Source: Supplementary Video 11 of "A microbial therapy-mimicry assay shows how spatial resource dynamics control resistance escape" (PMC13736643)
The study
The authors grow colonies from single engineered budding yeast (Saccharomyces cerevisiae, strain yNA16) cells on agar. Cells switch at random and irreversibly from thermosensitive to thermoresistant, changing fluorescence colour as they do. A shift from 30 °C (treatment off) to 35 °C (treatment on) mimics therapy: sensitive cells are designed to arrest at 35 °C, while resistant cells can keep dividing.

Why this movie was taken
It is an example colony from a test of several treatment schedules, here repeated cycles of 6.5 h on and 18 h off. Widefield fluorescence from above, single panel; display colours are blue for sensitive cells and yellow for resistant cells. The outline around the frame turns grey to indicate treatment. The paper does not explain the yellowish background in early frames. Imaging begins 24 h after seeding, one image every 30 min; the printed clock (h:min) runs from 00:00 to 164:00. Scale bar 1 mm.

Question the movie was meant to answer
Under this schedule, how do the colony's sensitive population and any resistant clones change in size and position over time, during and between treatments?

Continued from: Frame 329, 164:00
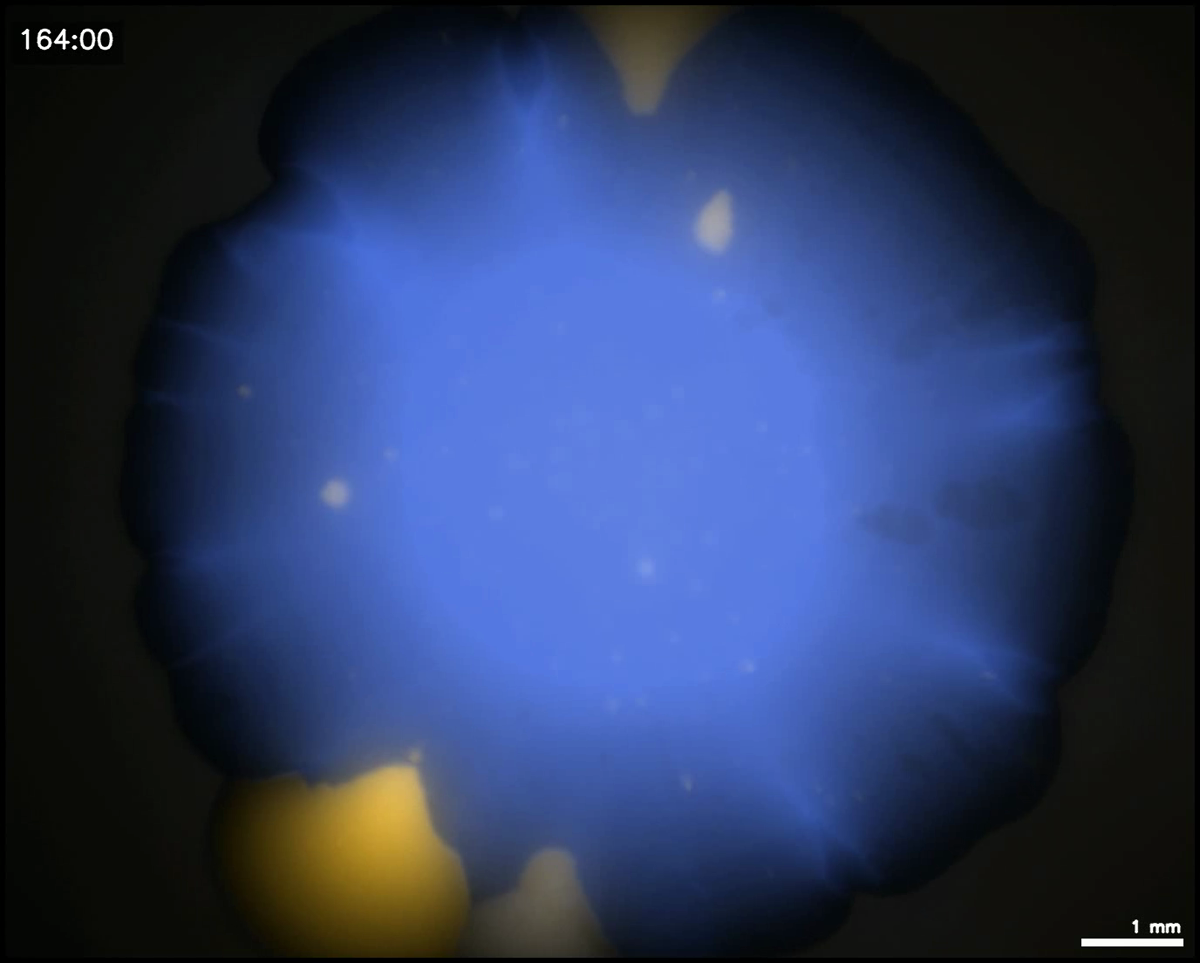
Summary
This colony expands through a rim of dividing cells on fresh agar, so temperature and position together decide which lineage gains. Sensitive cells widened it from 0.8 mm (00:00) to 3.4 mm (20:30), and about 10 mm by 164:00. Through six heat pulses they kept advancing at first, weakened over roughly the last 2–4 h of heat, crept at 10–17 µm per hour after cooling, then recovered late in the 18 h break, probably because the thermosensitive function is lost and restored slowly.

Resistant lineages appeared throughout, but most stayed as interior specks. One near-rim clone lengthened from about 58:00, then was left behind, though it kept enlarging slowly. Another, visible near 83:00, stayed at the rim, protruded clearly from about 101:00–104:00 and widened to 1.1 mm by 122:30 and at least 2.5 mm by 164:00. Two fainter rim clones followed from about 103:00 and flared mainly during the fifth break. By 147:00 the sensitive strip beside the lobe was closed or nearly so.

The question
The movie answers it partly. Sensitive cells grow in steps, slowing after each pulse and recovering, and remain the majority. Resistant clones stay confined unless they hold the rim. Frames at 58:00 and 98:00 show confinement; 123:00 and 164:00 show three clones at the edge. The lobe's lead grew fastest while sensitive neighbours stalled in breaks (101:00–116:00 and 123:00–140:30), although its own edge moved slightly faster in heat (about 40 against 35 µm per hour).

The study's companion movies, one colony each, put this in context. The untreated colony's front declines smoothly without steps and shows only small resistant specks by 86:30. Under continuous heat the sensitive front takes about 15 h to stop, and resistant cells then overrun the colony; even interior clones enlarge there. Interior clones here are therefore probably held back by still-active sensitive neighbours, not by position alone. Longer pulses (9 h) hold the sensitive cells smaller, but one rim clone becomes much larger. With single colonies, chance timing of switches cannot be separated from schedule. The variable background hides small clones early, and the field cuts off late resistant growth.

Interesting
First, arrest outlasts heat: the stall falls mostly in the breaks, so the effective treatment is offset from the schedule. I am confident of the delay, since after one 15 h pulse in a companion movie the front stayed nearly still for about 18 h, but less of its cause. Single-cell microfluidic time-lapse through one pulse would show when division stops and resumes.

Second, strong sensitive-signal wedges lie at slight bulges at 59:00 but increasingly at rim notches from 98:00 to 147:00. That revises my expanding-lineage reading: they may be slow-restarting patches, with less diluted protein, being squeezed by faster neighbours. Similar wedges form under the 4 h schedule but are not evident in the untreated colony, which links them to treatment. My confidence in the mechanism is low to moderate, since surface relief could contribute. Height maps, and regrowing sampled wedge cells to test whether the trait is inherited, would help.

Third, the lobe carries much stronger resistant signal than the other rim clones. It may be thicker, or the clones may differ in expression or fitness. I am sure of the difference, not its meaning. Flow cytometry and growth assays of each isolated clone at both temperatures would test this.

